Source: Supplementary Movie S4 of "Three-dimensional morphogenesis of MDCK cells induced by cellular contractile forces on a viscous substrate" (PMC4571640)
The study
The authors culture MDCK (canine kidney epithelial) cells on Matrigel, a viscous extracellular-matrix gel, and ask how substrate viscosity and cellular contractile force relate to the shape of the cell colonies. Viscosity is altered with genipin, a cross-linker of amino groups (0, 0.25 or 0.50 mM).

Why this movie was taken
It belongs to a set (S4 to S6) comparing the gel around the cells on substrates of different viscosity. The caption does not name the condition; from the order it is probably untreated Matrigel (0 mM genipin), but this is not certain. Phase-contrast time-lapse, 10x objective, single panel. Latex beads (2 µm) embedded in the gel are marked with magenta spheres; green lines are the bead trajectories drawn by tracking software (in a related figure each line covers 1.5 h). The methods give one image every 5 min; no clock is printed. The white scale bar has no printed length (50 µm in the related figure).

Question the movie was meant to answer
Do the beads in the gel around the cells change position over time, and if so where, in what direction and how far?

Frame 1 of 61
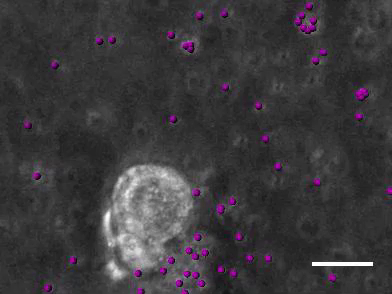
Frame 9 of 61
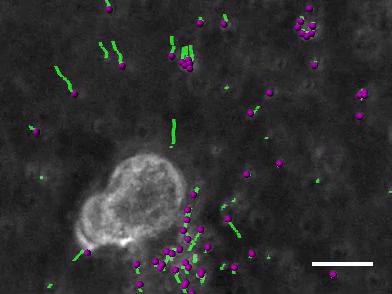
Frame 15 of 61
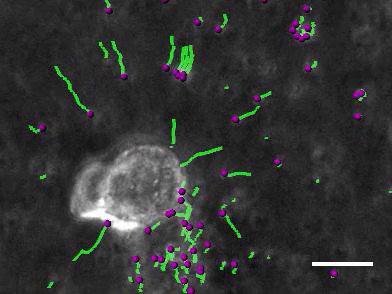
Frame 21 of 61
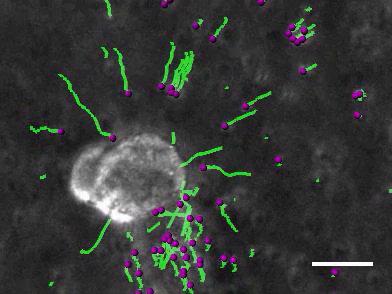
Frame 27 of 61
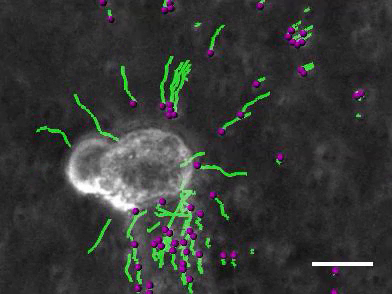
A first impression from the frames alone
The colony sits at the head of a bead-rich strip that existed before filming and may be a trail of gathered gel. Seen: beads are much denser behind the colony than elsewhere from the first frame. The strip is about as wide as the colony, looks hazier than the surrounding gel, and still extends to the lower field edge as it moves up. Gel ahead converges on the colony, and a few beads remain visible inside its outline (frames 32-39). Inference: the colony may collect gel from a wide area ahead, pass over or under it, and leave a narrow, compacted track. The strip would then record earlier migration. Simpler alternatives are an initially uneven bead distribution, or gel lifted into focus there.

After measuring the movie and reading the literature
Gel strip behind a cell colony keeps moving
In one film, a bead-rich, hazy strip lies behind a moving kidney-cell colony from the first frame, but it is not a still trail: its beads travel toward the colony throughout, as if the gel were being pulled, and how the strip first formed cannot be seen.

First, what could not be tested: there is no depth information, nothing before frame 1, and no view below the field. So where the strip came from is open, and this is one colony in one film.

The strip itself is real. From frame 1 it holds 24.9 marked beads per 10^4 px2 on average, against 0.94 and 0.23 in the flanks and 3.0 elsewhere. It is brighter, nearly as wide as the colony, and runs off the lower edge. Only in-focus beads are marked and the flanks are full of unmarked rings, so part of the ratio may be gel raised into focus, as the paper's laminin sections show under colonies.

A track left on the ground should stay put. This one does not: 7 of 7 strip beads followed for nearly the whole film moved 67+-7 px toward the colony, and 19 of 19 strip tracks alive at the end finished higher than they began. Far-field beads barely move. Averaged over the film, the strip (-1.15 px/frame) and the rear edge above it (-0.99 to -1.18) match, but not moment to moment: the edge outruns the beads in frames 1-19 and 49-61 and stalls between, while the beads keep coming. That looks like gel being pulled in, not rigid towing. A stretch gradient is not shown.

Some results favour laying-down. Ground newly exposed within the strip is hazy (+29 to +32), and 5 of the 19 tracks first appear mid-strip. Among the six tracked beads nearest the rear at the end, only three trace to before frame 5. Other results oppose it: ground vacated at x<118 looks like uncovered gel, and no front bead was followed out behind.

My reading (inference, about 55%) is a connected strand of gel under pull. Deposition during filming (20%) and an earlier-made strip now being pulled (30% as origin) are not excluded.

No other movie repeats it: 0 of 5, though none of the bead movies at this magnification has a travelling colony. Bead rows in S2 are visible but statistically weak.

The paper reports beads moving to cell masses; I found no rear strip in what I read, and Supplementary Figure 1 was not available. Contractile Matrigel strands are known (PMC6834294), as are dense tethers (PMC11244807). What is left is one new setting: behind a travelling epithelial colony.

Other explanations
Percentages are for how the strip moves now unless marked as origin.
1. Gel laid out behind during filming: about 20%. For: hazy newly exposed ground at x>128; 5 of 19 surviving strip tracks begin mid-strip and several short tracks begin within 15 px of the rear outline. Against: beads do not stay put, front beads end at the outline and none was followed out of the rear, and ground covered in frames 1-8 and vacated at x<118 is not hazy (+1.4 to +5.0 vs +1.9 to +3.4 in never-covered left flank; x 118-128 intermediate, +14 to +23). That x<118 zone may have lain under a raised lobe.
2. Strip made by passage before filming and now pulled: not excluded, about 30% as origin.
3. Gel lifted into focus: about 45% as a contributor to density and haze; does not by itself explain sustained upward motion of the beads.
4. Uneven bead mixing: about 20% as origin.
5. Stage drift: rejected (-0.10 px/frame far field).
6. Debris or thin cell extensions in the haze: not testable.

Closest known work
Nearest opened: PMC6834294 (passages): several cell types including A431 epithelial cells contract the cell-Matrigel composite into strands and networks, with gel features tracked; same material and force. Left as new: a strip behind a single travelling MDCK colony, in one film.
PMC11244807 (passages): densified tethers between contracting cells or clusters, 3-5x denser; similar dense band, but a fibrous-network model and no traveller.
PMC9289519 (passages): review of collective migration with collagen remodelling and gradients; different matrix, no such strip in passages read.
PMC4571640 (source, opened): gel pulled to colonies by contraction; strip not described.
Title/abstract opening only: PMC6327038, PMC12714399, PMC11717197, PMC8257581. Vernon 1992, cited in PMC6834294, not opened.

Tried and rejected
Stage drift (far-field beads nearly still). Static trail (19 of 19 surviving strip tracks move up). Rigid towing (rear edge advances in steps, strip does not follow them). Stretch gradient (CI includes zero), although y spread of seven beads rose from 8.8 to 14.6 px. Bead line-up in S2/S3 (1 of 7 and 0 of 7 frames above null). Count of beads inside the outline (mask notched, discarded). Haze by octant: +21 to +11 in S4 up to frame 46, then -1 at frame 61, when the strip falls across two octants; weak in S5, absent in S6, where segmentation is rough. Corrected from my first draft: 'most beads at the strip head come from lower in the strip' (only 3 of 6 are traced to before frame 5) and 'keeps pace with the rear edge' (true only as a whole-film average).

